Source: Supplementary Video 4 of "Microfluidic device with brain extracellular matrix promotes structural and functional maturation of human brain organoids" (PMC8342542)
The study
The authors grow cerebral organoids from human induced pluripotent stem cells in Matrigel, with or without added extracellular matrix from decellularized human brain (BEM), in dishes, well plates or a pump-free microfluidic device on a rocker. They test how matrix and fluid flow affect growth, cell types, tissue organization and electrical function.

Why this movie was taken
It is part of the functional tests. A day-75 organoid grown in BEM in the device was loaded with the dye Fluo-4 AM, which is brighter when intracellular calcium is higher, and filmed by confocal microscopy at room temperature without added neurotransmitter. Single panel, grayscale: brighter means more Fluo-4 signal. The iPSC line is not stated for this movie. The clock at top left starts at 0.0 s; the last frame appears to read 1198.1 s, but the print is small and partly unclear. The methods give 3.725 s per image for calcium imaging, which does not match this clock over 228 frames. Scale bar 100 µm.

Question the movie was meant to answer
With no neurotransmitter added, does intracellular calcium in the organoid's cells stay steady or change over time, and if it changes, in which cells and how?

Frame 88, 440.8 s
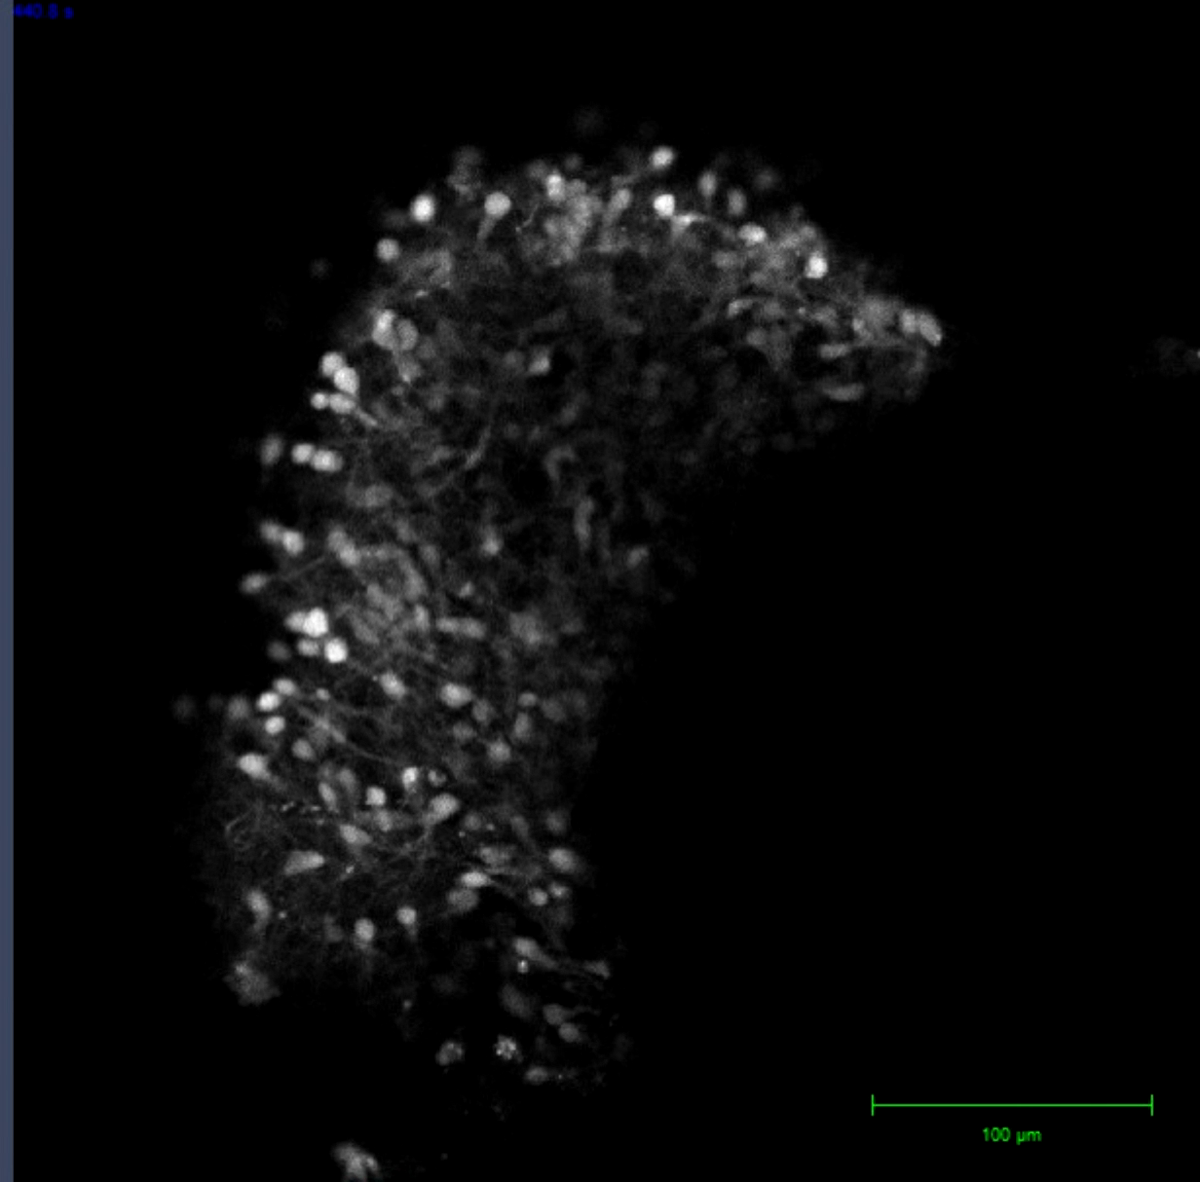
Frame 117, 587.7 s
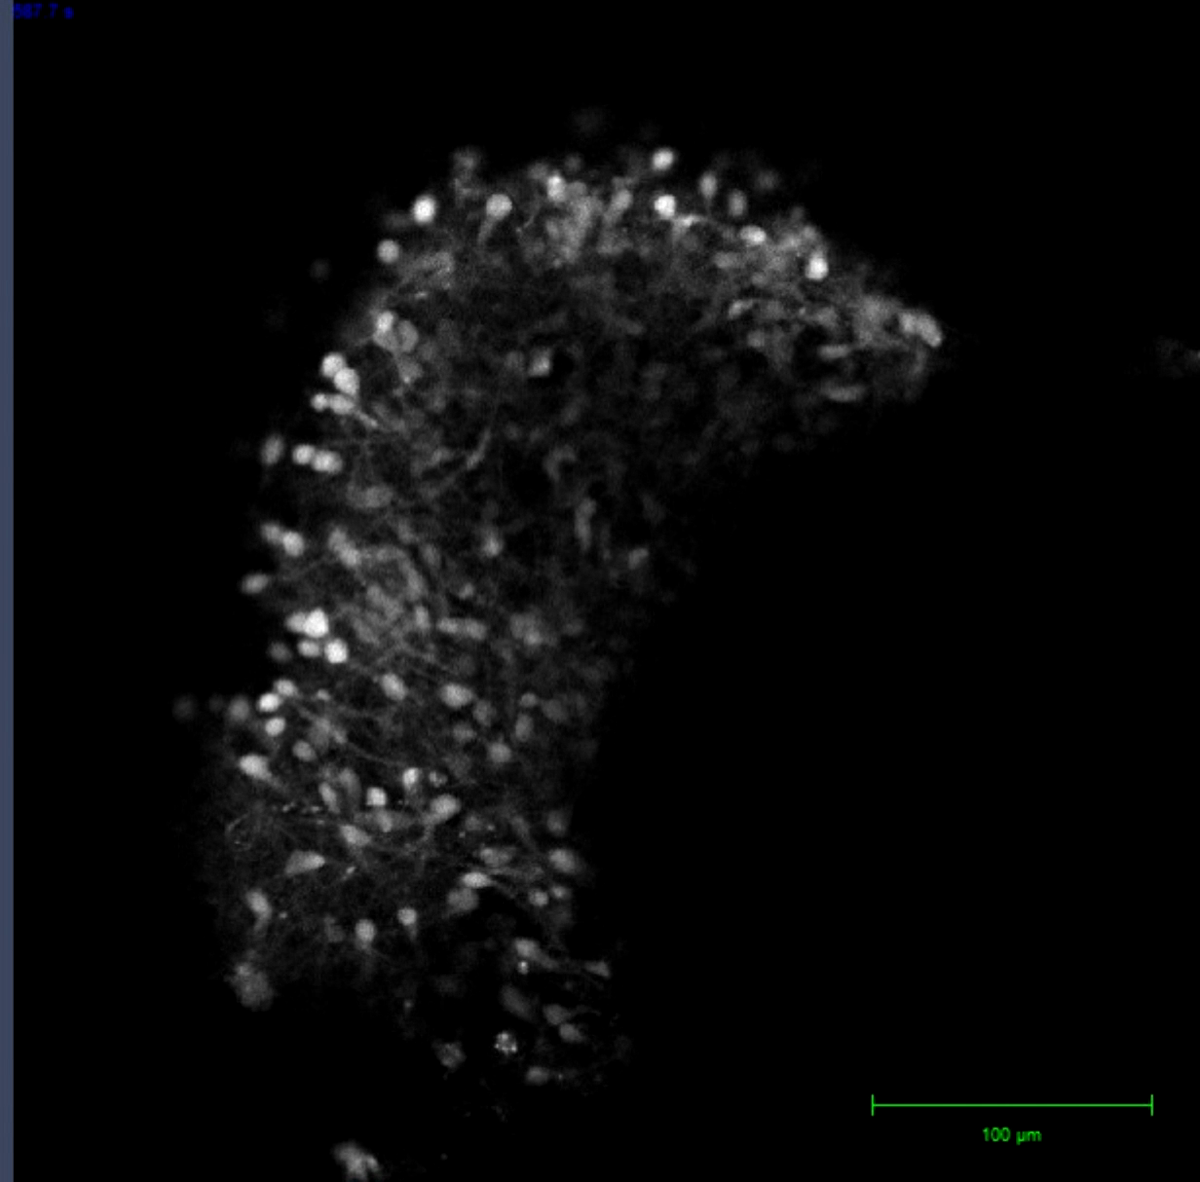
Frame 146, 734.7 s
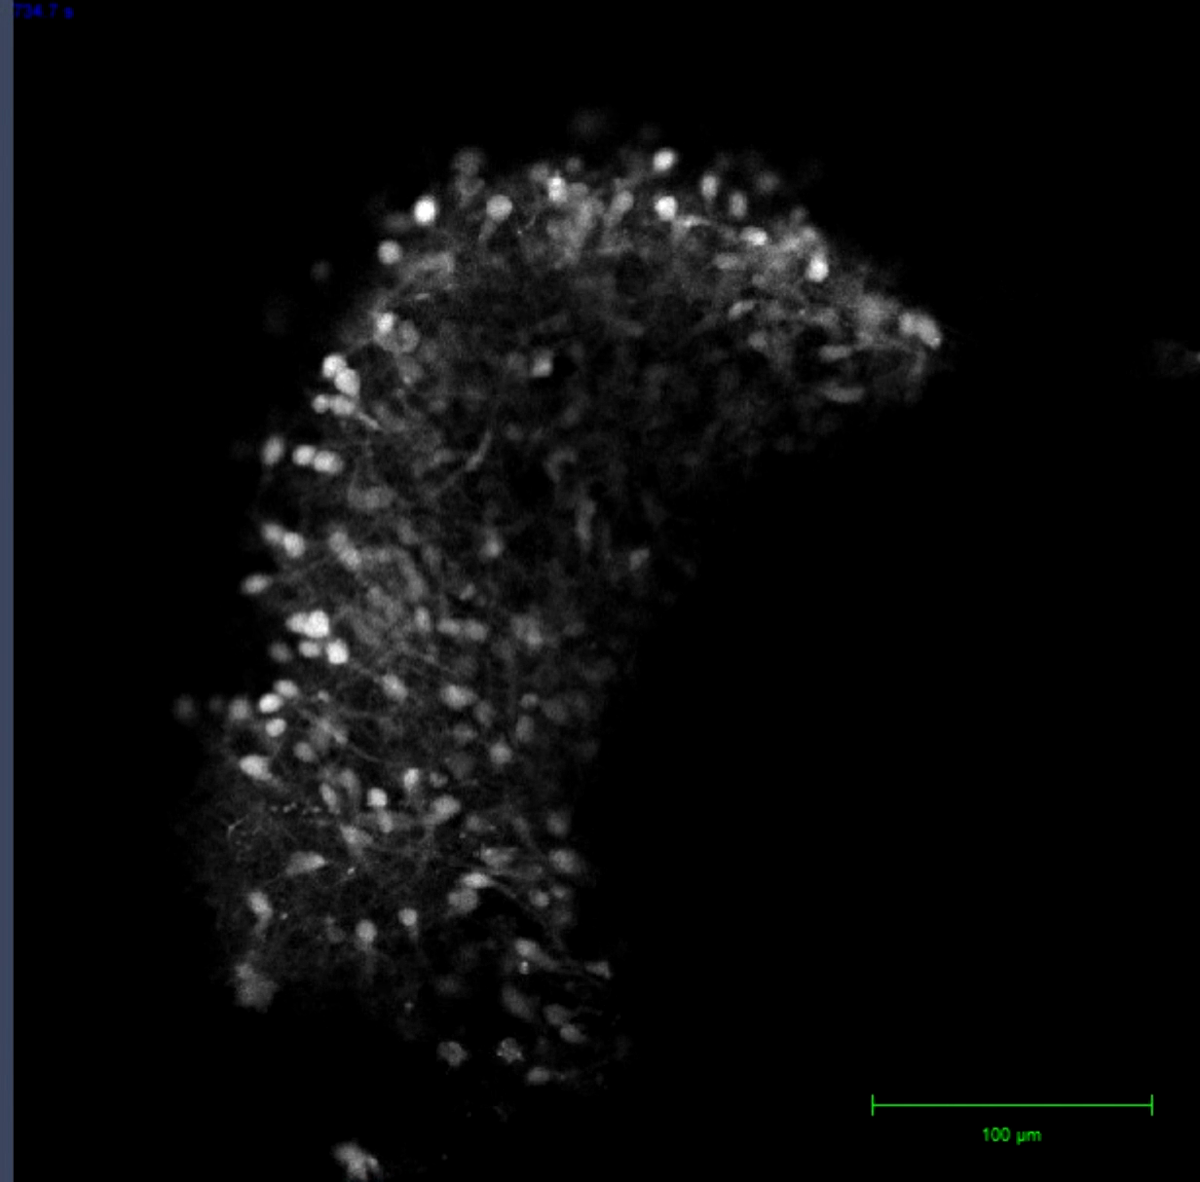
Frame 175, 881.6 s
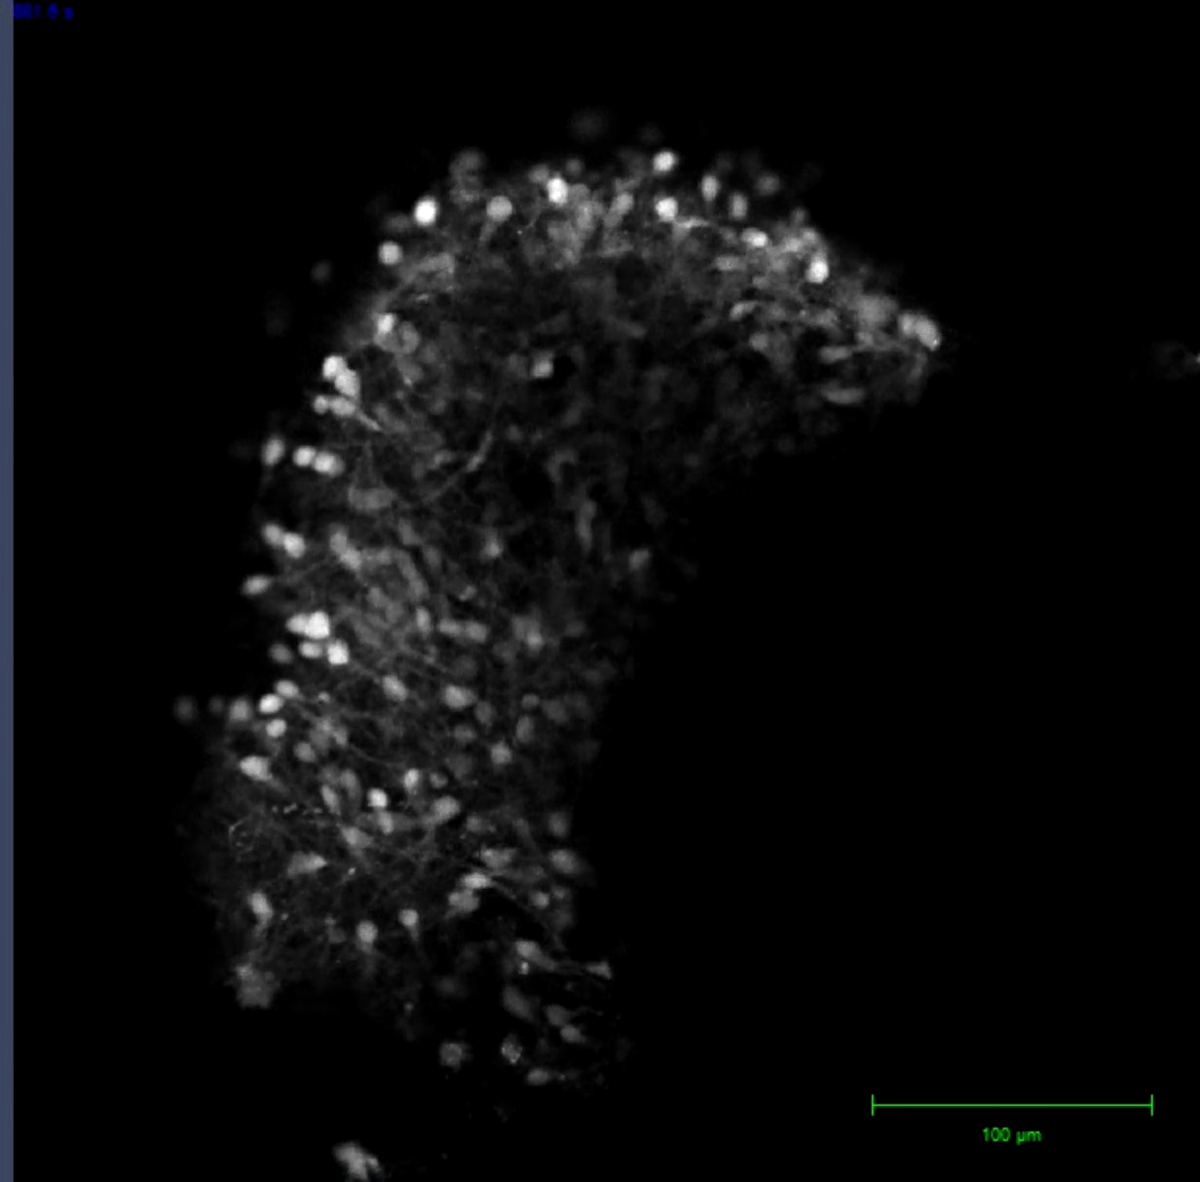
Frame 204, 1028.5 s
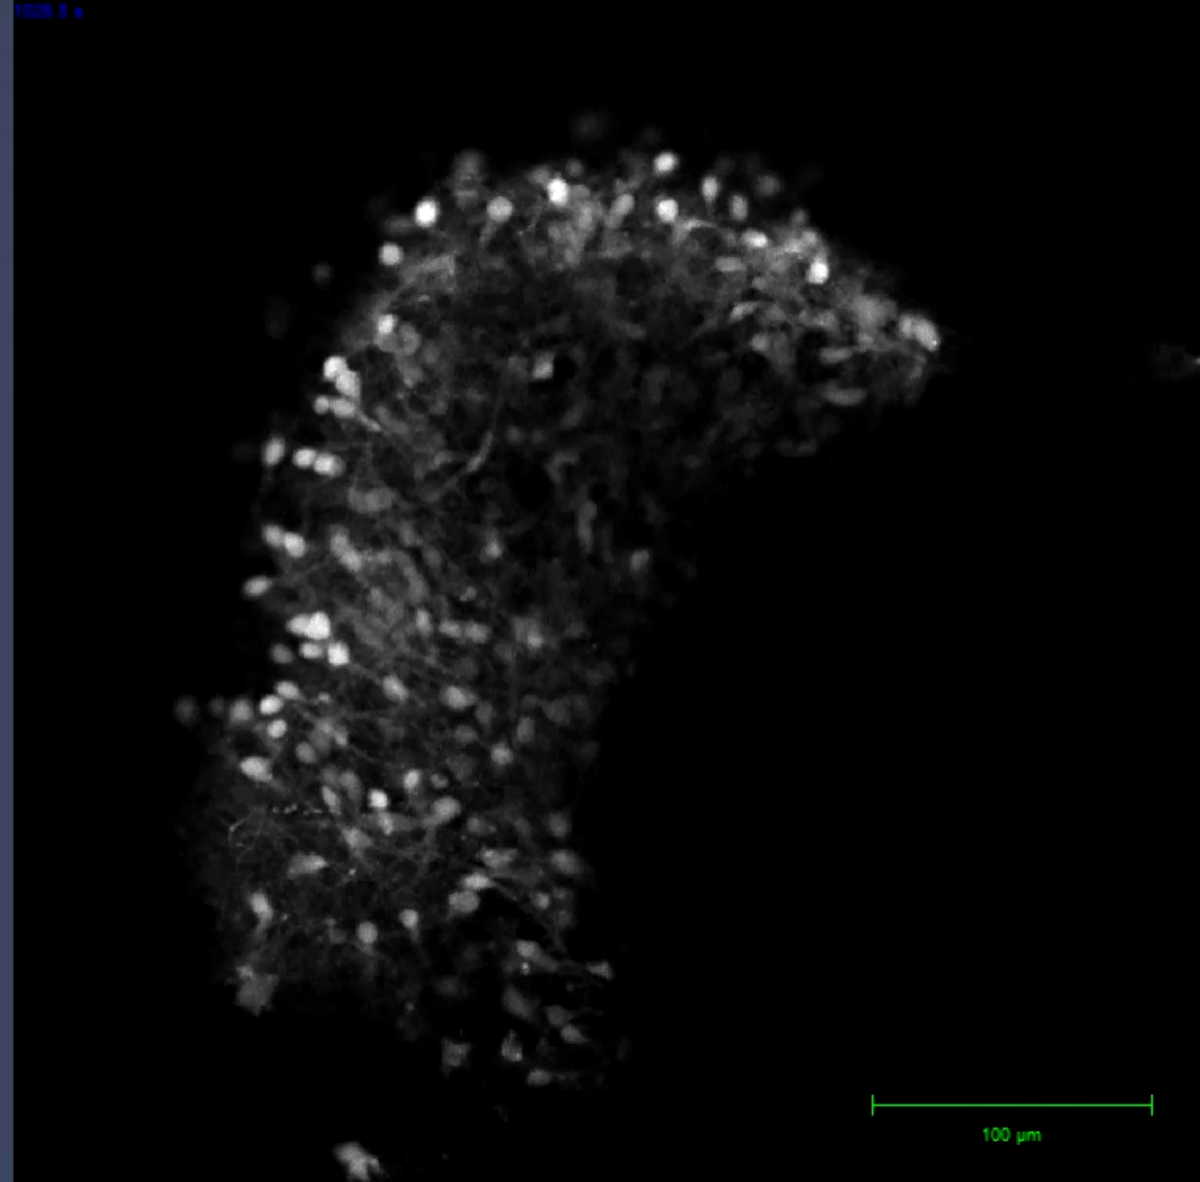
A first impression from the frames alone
Two neighbouring cells change shape reversibly while cells around them hold still. Frames: these cells begin rounded with separate bright granules, become lobed or angular in the later sheets, and are again different at the end. Notes record one moving about 3 µm, then extending and withdrawing a projection between about 850 and 1134 s, while nearby teardrop cells stay put. The study background does not predict motile cells. Knowledge: microglia-like cells can arise in some cerebral organoids. Inference: they may be surveying or phagocytic cells with dye or cargo in vesicles, migrating progenitors, or blebbing cells. Reversibility argues against simple fragmentation.

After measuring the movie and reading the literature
Two shape-shifting cells in a brain organoid
In a calcium movie of one human brain organoid, two small grainy cells at the tissue edge keep pushing out and pulling back lobes for about 19 minutes while the neuron-like cells beside them keep their shape; they could be immune-like cells or stressed cells, and nothing in the movie says which.

What these two cells are cannot be tested here: the film has one dye, one plane, one organoid and no marker for cell type or death. What can be tested is whether they really change shape.

They do, in 2 of 2 cells. At the loose lower end of the tissue, two small grainy cells push out lobes and tapered projections and pull them back for about 19 minutes. The left cell starts lobed, rounds up, extends on other sides and ends as a wedge. The right cell has bright granules that rearrange, and grows an upward projection from about frame 165 that has mostly withdrawn at the end. It shifts 3.6 µm relative to its neighbours; the left one only 0.7 µm.

Among 168 bright spots, four lose their pattern over 486 s: these two, a dim lobed object at the top edge that also reshapes, and a spot that vanishes. Measured by one rule, the two cells rank first and second of 49 in median edge speed (0.35 and 0.41 µm/min; controls 0.00-0.29). The separation is not clean: at the 95th percentile one control ties with the left cell, though its edge peaks are brief. Drift is smooth and four neighbours keep their shape, so turning or refocusing is an unlikely sole cause. The reader's time window was too narrow, since the activity spans the film.

The reader saw no reason to expect motile cells. The paper in fact reports IBA1+ and CD68+ microglia throughout organoids of this group at day 74. Amoeboid microglia-like cells are therefore my first choice, at about 50%, by inference.

Several results weigh against it. Organoid microglia are reported as ramified by day 52, and these cells are compact. The right cell's granules dim midway, though with a small local shift. Edge peaks last longer (median 124 and 108 s) than average blebs in human stem cells, but 19% are short, and room temperature would slow blebs. Reversal does not exclude injury, because neuron-like cells can recover from blebbing. Stressed or dying cells stay at about 30%.

The paper uses the film for calcium spikes; none of the three regions in Fig. 7e lies on these cells. The other two movies opened are stained z-stacks. Moving processes are known for labelled microglia added to human organoids and for innate microglia in rat microtissues. What is left as new is small: two unidentified reshaping cells in an unlabelled human organoid. Staining the filmed cells for IBA1 and CD68, with a death dye and z-stacks, would decide.

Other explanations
1. Stressed or dying, blebbing cells at an exposed edge, about 30%. FOR: compact, granular, among debris; R dims; bleb timing overlaps once cooling is allowed for; neuron-like lines can recover from blebbing, so reversal does not exclude it. AGAINST: tapered projections; no break-up in 19 min; L's light does not fall. UNTESTED: death dye.

2. Motile progenitor, young neuron or other non-immune cell, about 15%. FOR: neural cells are the bulk of such organoids (established knowledge); thread on L. AGAINST: lobes on several sides, little net travel, no leading process. UNTESTED: lineage stain.

3. Fixed shape turning, focus drift, compression, or a calcium change inside a fixed outline, about 5%. FOR: one plane, local step at frames 127-133, compressed video; a few control outlines are as noisy at the 95th percentile. AGAINST: four neighbours keep correlation of at least 0.97 at 973 s; separate lobes come and go at different times in the two cells; both lead 49 cells in median edge speed. UNTESTED: z-stack.

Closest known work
NEAREST, opened by passages: PMC12606696: live imaging of EGFP-labelled iPSC microglia added to human cerebral organoids; processes constantly moving, soma stationary; amoeboid-like shape after LPS. Same: motion in human organoids within minutes. Differs: added, labelled, ramified cells.

PMC13193015, opened by passages: rat cortical microtissues with innate microglia, live-labelled with IB4; processes extend and retract, soma mostly stationary. Same: live motion of cells that were not added. Differs: rat primary tissue, identified cells, ramified at baseline.

PMC8342542 (source, opened): IBA1+/CD68+ cells, fixed.

PMC6177485, opened by passages: innate microglia in cerebral organoids, rounded to day 31, ramified by day 52; no motion in the passages found.

PMC7982483, opened by passages: review; embryonic microglia migrate in slices and turn amoeboid reversibly during phagocytosis.

PMC10791787, opened by passages: Fluo-4 in rat microglia by patch pipette.

PMC6414319 and PMC10329692, opened by passages: bleb timing; recovery from blebbing.

PMC13282650, searched in text for motility and live imaging, no match.

Left as new: 2 unidentified reshaping cells in one unlabelled, dye-loaded human organoid. Microglial motion itself is known.

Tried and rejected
Drift, repeated frames and focus as sole cause: not sufficient. 'Only these two cells reshape': rejected, a dim top-edge object does too. Edge speed at the 95th percentile as a clean separator: failed, a control ties with L. Bleb timing as proof against dying cells: weakened, 19% of edge peaks are below 72 s and cooling would slow blebs. Clump at (1158,350) as a moving cell: rejected. Area and circularity of the controls in a check: discarded, outlines merged with neighbours. R's dimming as dye release or death: not concluded, local step at the same time. Image of Supplementary Fig. 16: not openable.

